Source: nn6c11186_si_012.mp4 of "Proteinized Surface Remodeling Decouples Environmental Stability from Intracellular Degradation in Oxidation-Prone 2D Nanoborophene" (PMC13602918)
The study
The authors coat borophene (BPH), thin boron sheets, with human serum albumin to make PBPH, and compare how the two behave in solution and in cultured A549 human lung cancer cells.

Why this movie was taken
It belongs to a set of label-free live holotomography recordings of A549 cells given BPH or PBPH. This one is most likely PBPH, but the match to a caption is unsure: file order points to an 8 h PBPH series, while the printed clock fits a 12 h PBPH series. It is a single grey panel with no fluorescent marker; grey reports refractive index, brighter being higher (scale 1.322 to 1.367). The printed clock reads 11:20:00 (time point 341 of 361) in the first usable frame and 12:00:00 (361 of 361) in the last, which works out to 2 min per time point. Magnification differs between these frames, and the focal plane may too. Scale bar 5 µm. No label identifies particles or cell structures.

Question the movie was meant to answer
Where are particles relative to the cell, and does their position or appearance, or that of the cell, change over time or with depth?

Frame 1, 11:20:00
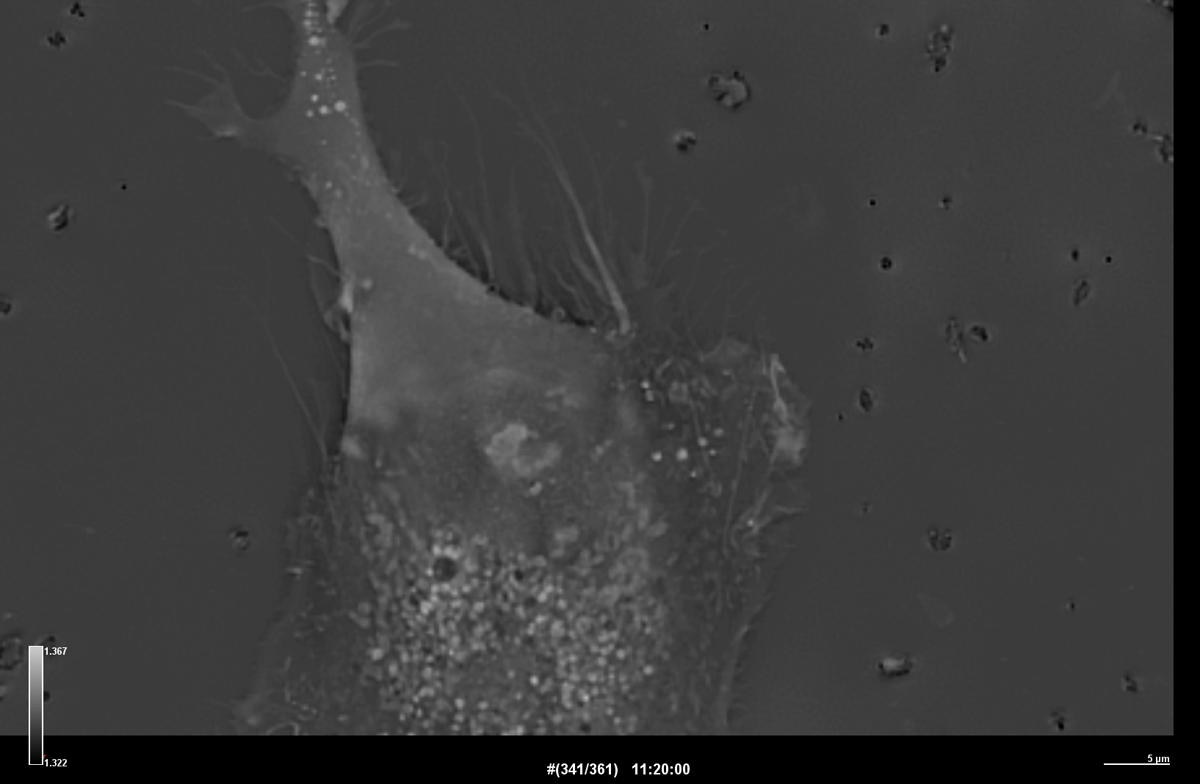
This A549 cell, a lung carcinoma line derived from alveolar type II-like epithelium, is late in the recording (11:20) and still spread and attached. It extends a long tapered process with a branched, filopodia-bearing tip, and fine fibres fan out from its concave edge, either filopodia or retraction fibres left as that margin pulled in. The smooth region holding an irregular high-index body is probably the nucleus with its nucleolus. Beside it the cell has packed hundreds of dense granules, with a few low-index, probably fluid-filled vacuoles among them; short threads at the flanks may be mitochondria.

Cells like this normally take up particles by endocytosis and carry them along microtubules toward perinuclear lysosomes. The experiment asks whether albumin-coated borophene, the likely treatment, follows that route and whether the cell tolerates it. Scattered clumps on the cell-free substrate are plausibly particle aggregates; their dark cores need not mean low index, since strong scatterers can reconstruct falsely. The perinuclear granules could include loaded endolysosomes, but A549 cells also make lipid droplets and lamellar bodies of similar contrast, so index alone cannot show uptake. The intact outline, without obvious blebbing or rounding, argues against overt death at this stage.

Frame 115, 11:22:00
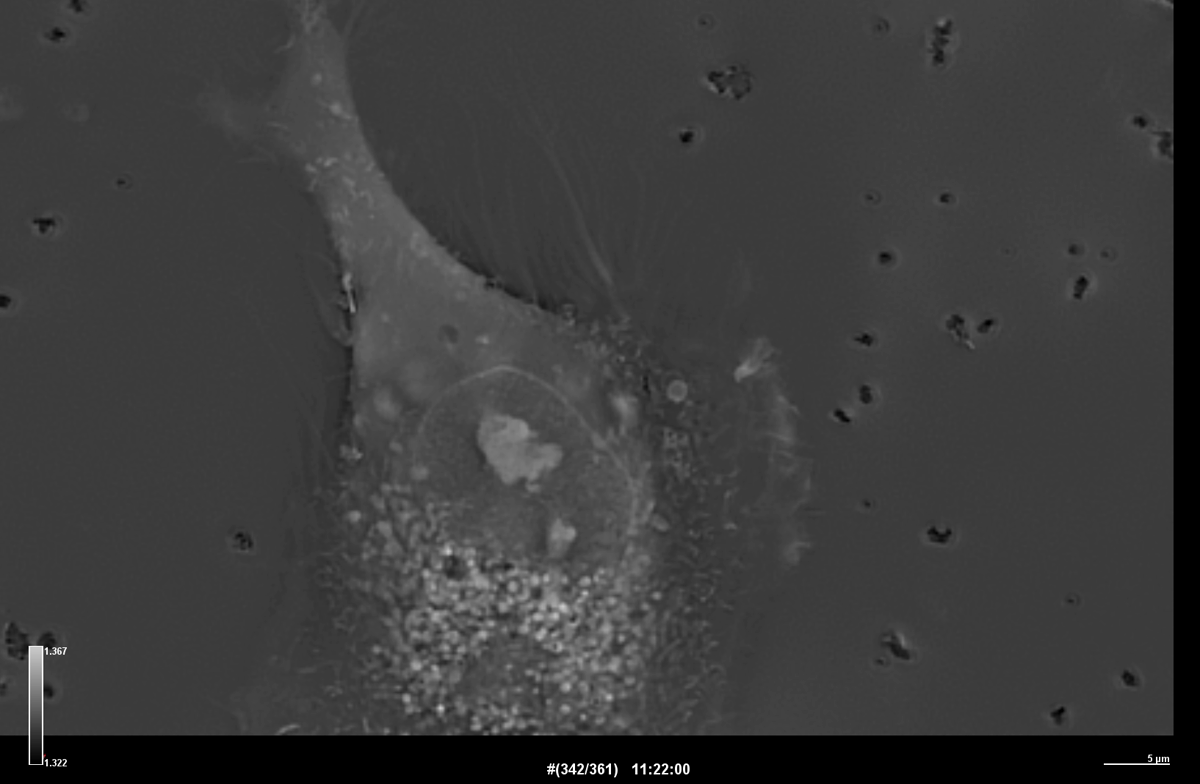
The cell now shows its interior more than a new state: its features keep changing while the clock stays at 11:22, so the optical section has moved, probably upward from the substrate. The attached fibres and branched tip fade as the nucleus comes into focus. A thin, dense rim, probably the nuclear envelope, encloses a low-index nucleoplasm with one large lobed nucleolus and a smaller one, which firms up the earlier reading of this region. Intact envelope and nucleoli indicate an interphase nucleus with no sign of condensation or fragmentation.

Organelles crowd against one side of the nucleus, where endolysosomes often gather, while wormlike bodies at the flanks are probably mitochondria. The flat margin's fold and peripheral granules are also rearranged, plausibly from ruffling and vesicle transport, though depth confounds this. Dark clumps persist on the cell-free substrate; none is recognisable inside the nucleus in this section, and uptake into the granules remains unproven.

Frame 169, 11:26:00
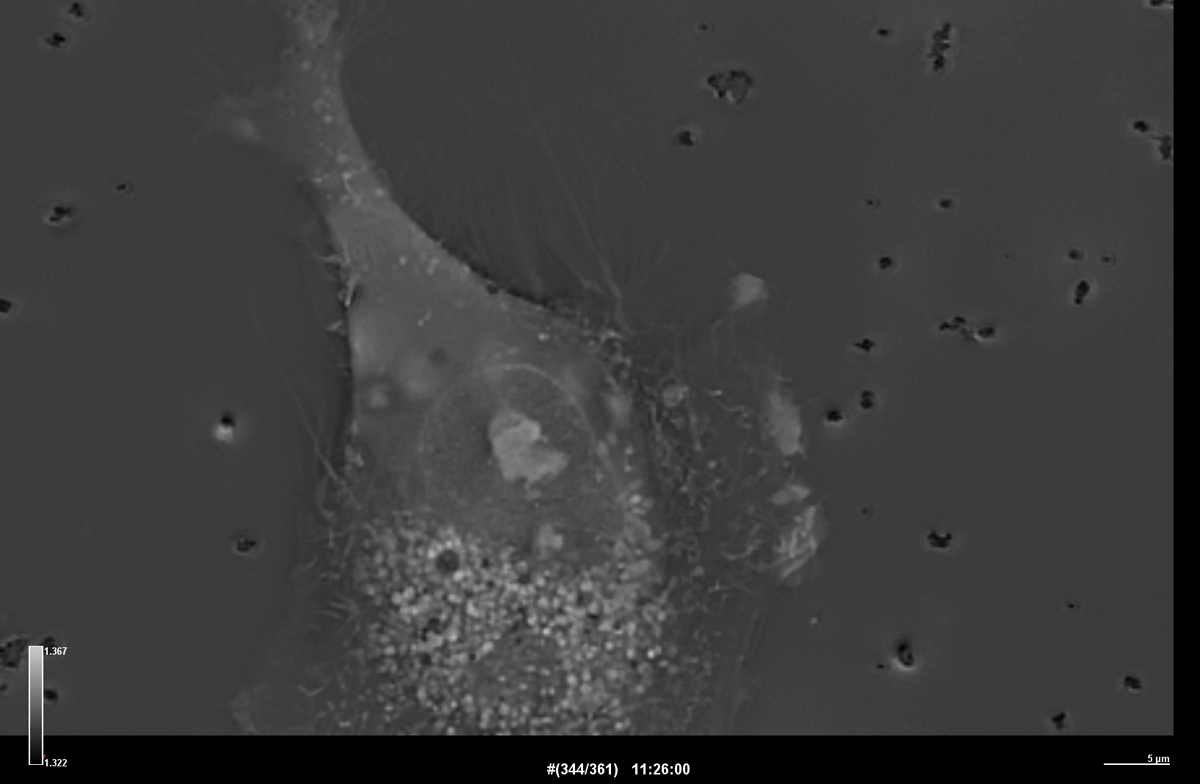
The cell keeps remodelling its thin margin while its nucleus stays intact and in interphase. By 11:26 the margin's folds have become separate lobes and a ribbed patch; because comparable nuclear sections at 11:22, 11:24 and 11:26 all differ there, depth alone is a less likely explanation than before. Probably actin-driven ruffles are rising and collapsing within minutes, which can also drive macropinocytosis, though no engulfment is visible. The wormlike organelles behind the margin also rearrange, consistent with transport along microtubules.

The basal section at 11:24 brought back the substrate fibres and showed small dense granules in the process and near the margin, so granules are not only perinuclear. The nucleoli shift slightly, perhaps through nuclear rotation or a small focus difference. One vacuole beside the nucleus looks larger, but swelling cannot be separated from focus.

Outside, a compact body with paired high- and low-index sides newly appears near the cell's flank, probably a particle drifting into focus or settling. It remains extracellular, and uptake is still unproven.

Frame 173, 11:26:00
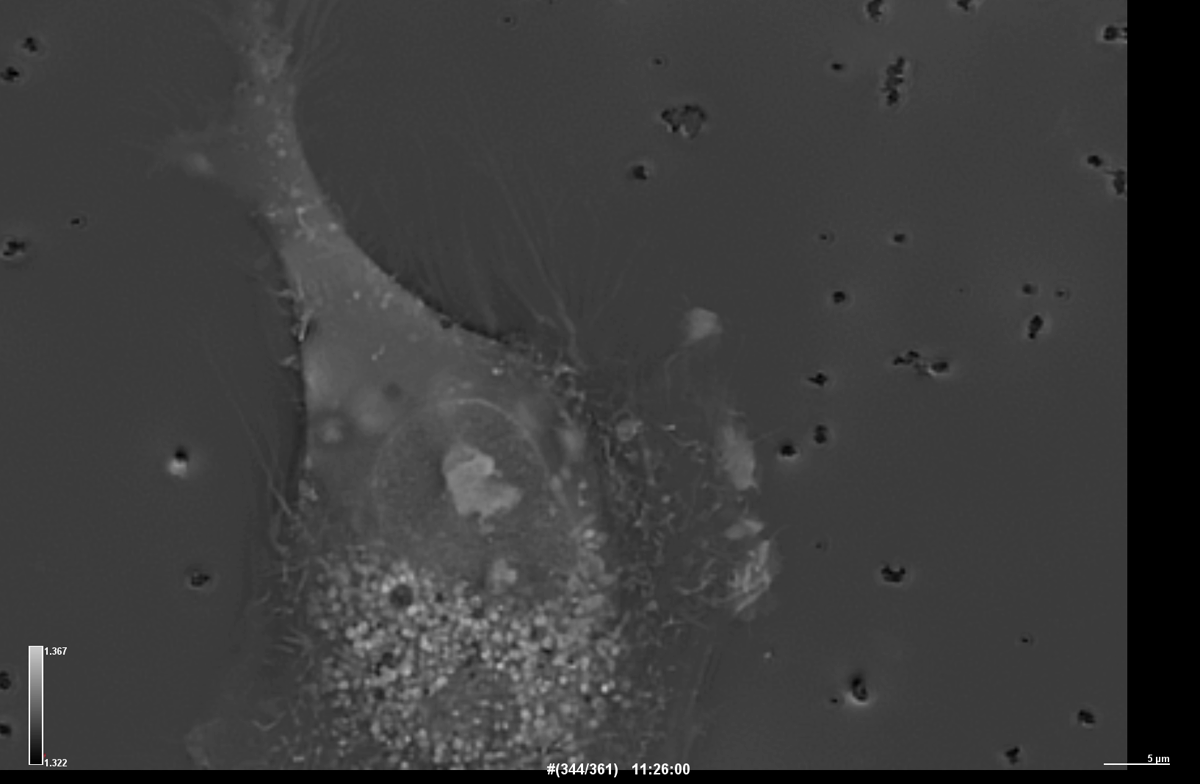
The cell has not changed over this interval: the clock stays at 11:26, and the cell and the surrounding clumps are displaced together as the view is moved. The lobed nucleolus, the nuclear rim, the vacuoles, the marginal ruffles and the body beside the flank all keep their shapes and spacing, so this displacement is neither migration nor particle drift.

The extra strip now in view shows the process continuing away from the cell body, with fine fibres along its sides. These are probably filopodia or retraction fibres, so adhesive contacts may extend along the process as well as at its branched tip and the concave margin.

Most clumps still lie on the cell-free area, clear of the cell's edge. This single moment cannot show whether they are stuck there or settling, and it adds no evidence for uptake into the perinuclear granules.

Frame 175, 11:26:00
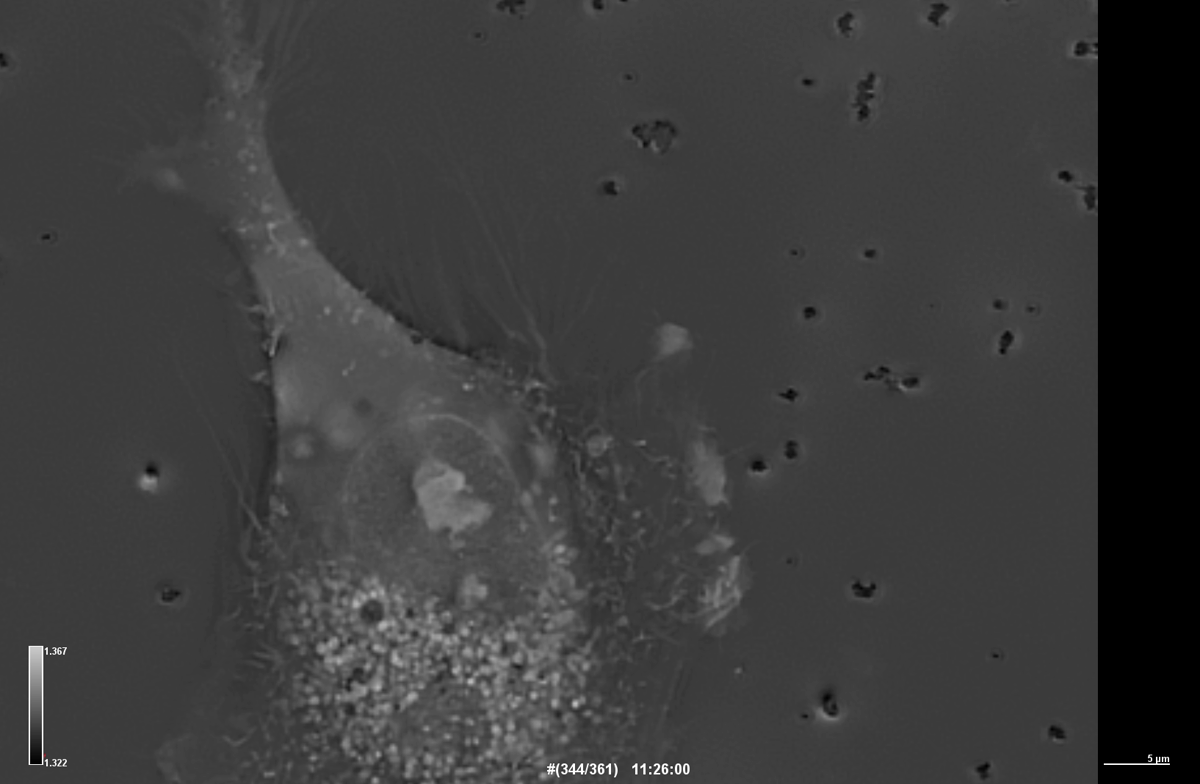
The cell did not visibly change. The clock stays at 11:26, and the nucleus, granules, marginal lobes and extracellular clumps are all displaced together with their shapes and spacing kept, so the view is still being moved and neither the cell nor the particles have migrated.

This section does show how close the cell and the clumps are. The nearest clump sits only about 2 to 3 µm beyond a lobe of the ruffled margin, and a faint, thin filament extends from that lobe toward it and its neighbour without clearly touching either. It is probably a filopodium or retraction fibre. In other cells, filopodia can catch particles and draw them back to the cell body, but a single moment cannot show whether this one is probing or was simply left behind. With no visible contact, wrapping or engulfment, these clumps remain extracellular in this section, and uptake is still unproven.

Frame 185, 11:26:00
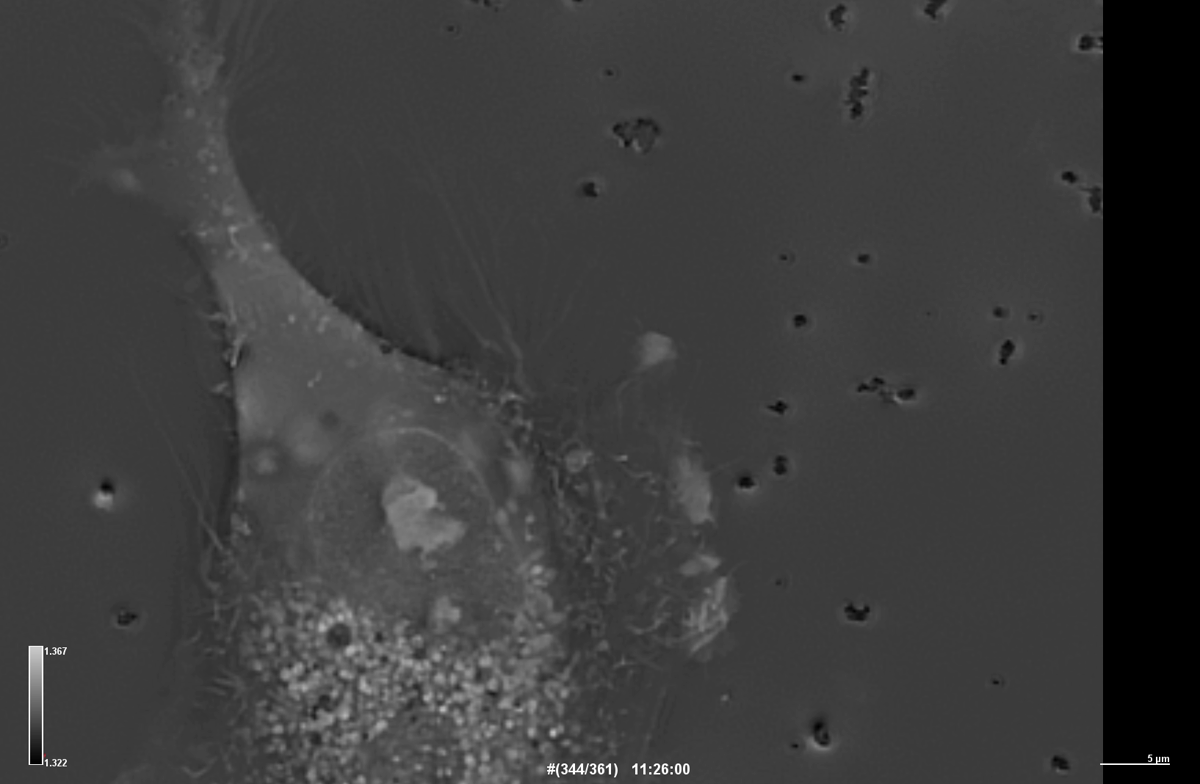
The cell did not visibly change: the clock is still at 11:26, and the nucleus, granules, marginal lobes and extracellular clumps shift and enlarge together as the view is moved and slightly magnified. The gap between the ruffled margin and the nearest clumps therefore holds no new information about approach or capture.

This section does show the largest low-index vacuole sitting at the nuclear edge of the granule mass, with dense granules pressed around it. In other cells, lysosomes dock on and fuse with macropinosomes or swollen endosomes in this way, so the vacuole could be an endocytic compartment receiving them. Simple crowding would look the same at a single time point, and no fusion is visible. The vacuole contains no recognisable clump, so it does not show that particles have entered the cell.

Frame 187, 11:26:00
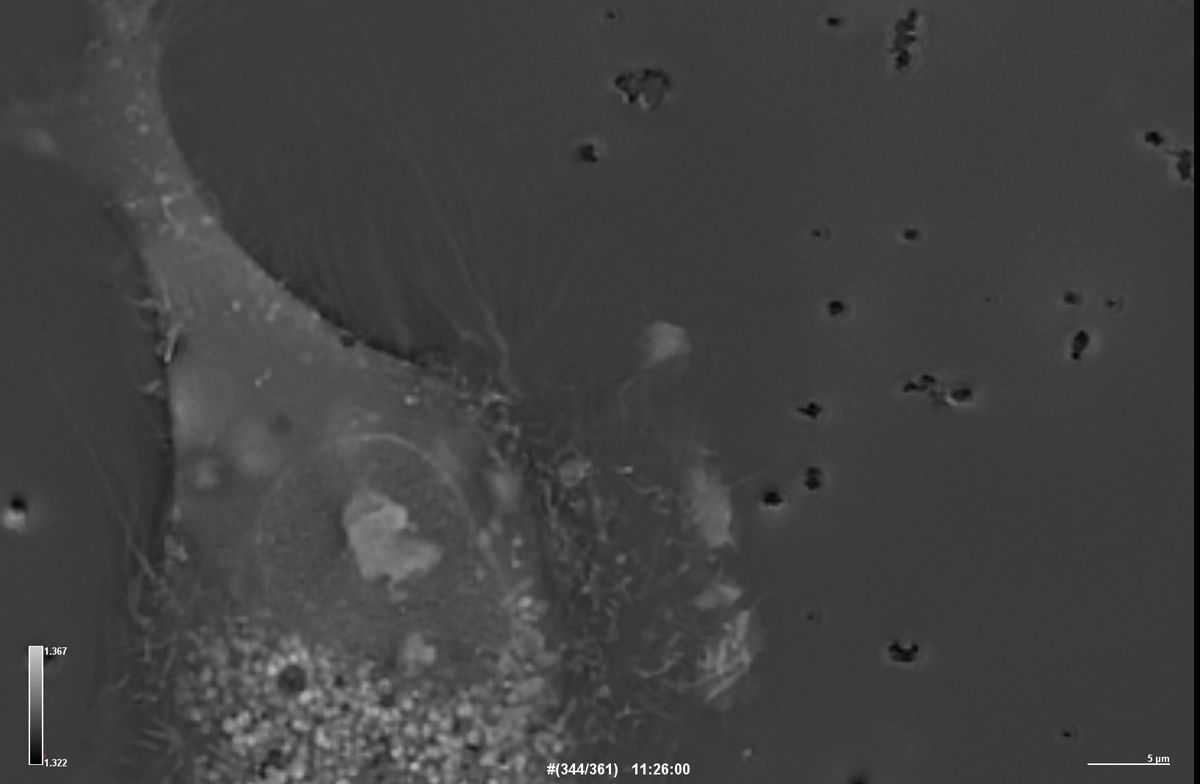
The cell did not visibly change. The clock is still at 11:26, and the nucleus, granules, ruffled margin and extracellular clumps enlarge together, so the wider spacing between clumps is magnification, not dispersal or movement away from the cell.

The closer view does bear on how this cell could take the material up. The clumps range from compact bodies about 1 µm across to irregular, multi-lobed or chain-like groups of roughly 3 to 4 µm, which suggests that smaller particles have stuck together. In other cells, clathrin-coated pits mostly handle cargo up to about 200 nm, so clumps this large would need macropinocytosis or phagocytosis-like wrapping, and an epithelial-derived A549 cell is probably not efficient at the latter. Size could therefore help explain why these clumps remain outside, though simple lack of contact would do the same. Finer particles, too small to recognise here, could still have entered the granules unseen.

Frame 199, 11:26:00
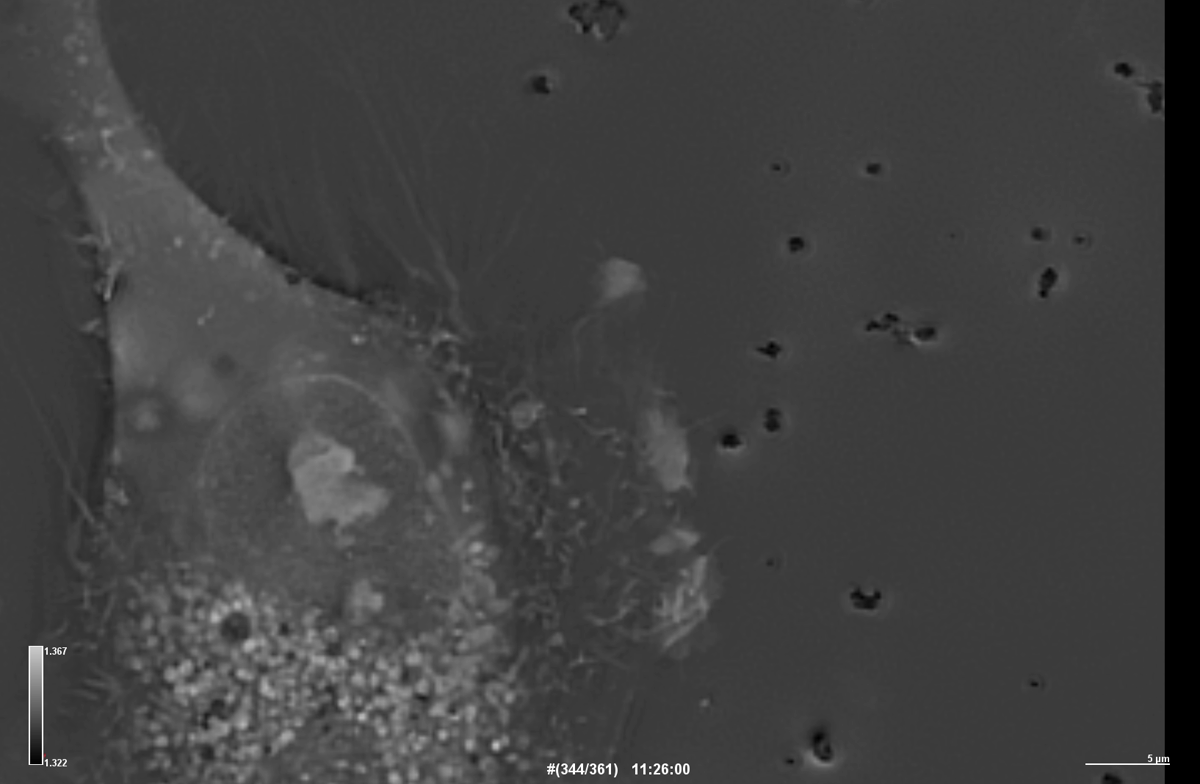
The cell did not visibly change. The clock is still at 11:26, and the nucleus, granules, ruffled margin and clumps shift together as the view moves, bringing more of the granule mass and another extracellular clump into sight.

The added area shows how uniform the granules are: mostly rounded, high-index and somewhat under 1 µm, quite unlike the irregular, dark-cored clumps outside. That fits a population the cell makes itself, such as lipid droplets, lamellar bodies or lysosomes, although fine particles inside lysosomes could be hidden. Several small dark spots lie between them. I earlier treated such spots as probable fluid vacuoles, but because the particles outside also look dark, small internalised particles remain possible; the smooth, round outline of the largest still favours a vacuole.

The nuclear rim fades where the granules crowd near the smaller nucleolus, probably because organelles overlap the nucleus in depth. This gives no evidence of nuclear entry.

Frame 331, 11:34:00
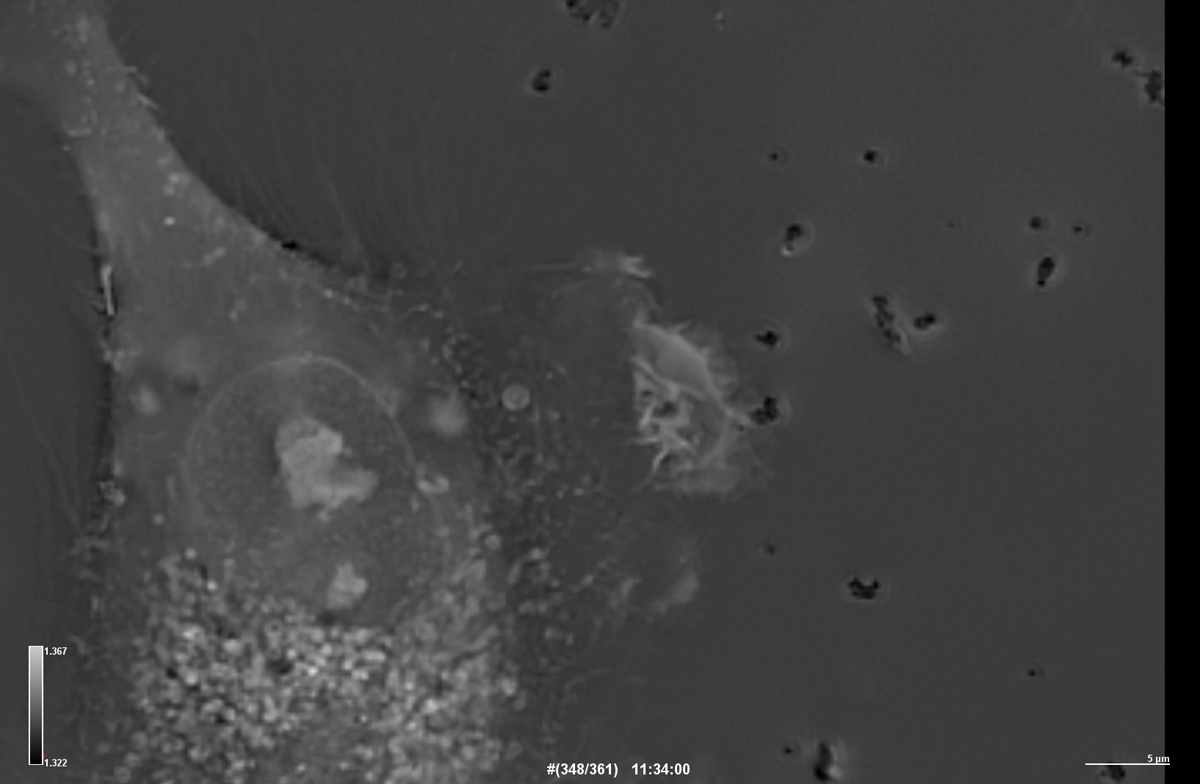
The cell has turned its ruffling toward the nearest clumps and now appears to touch them. The diffuse lobe facing them folded into a ring-like ruffle by 11:30, then became a spiky sheet whose edge advanced about 4 µm overall, while the ribbed patch farther along the margin faded. This is probably local Arp2/3-driven actin assembly shifting along the edge, with Rac activation a likely trigger.

As the sheet arrived, the nearer clump moved about 2 µm outward and joined its neighbour, and a thin projection now meets the pair. The membrane may have pushed it. However, a chain-like clump far from the cell also reoriented, so these aggregates are loosely held and could move passively. Lack of contact no longer explains their exclusion well, but no clump is drawn inward or enclosed.

The 1.6 µm rimmed body behind the margin predates this ruffle. Its interior has a clearly higher index than the cytoplasm and medium around it, which fits a dense organelle, such as an endolysosome or rounded mitochondrion, better than a macropinosome freshly filled with medium. The large vacuole is no longer evident, through fusion, movement or focus. The nucleus stays intact.

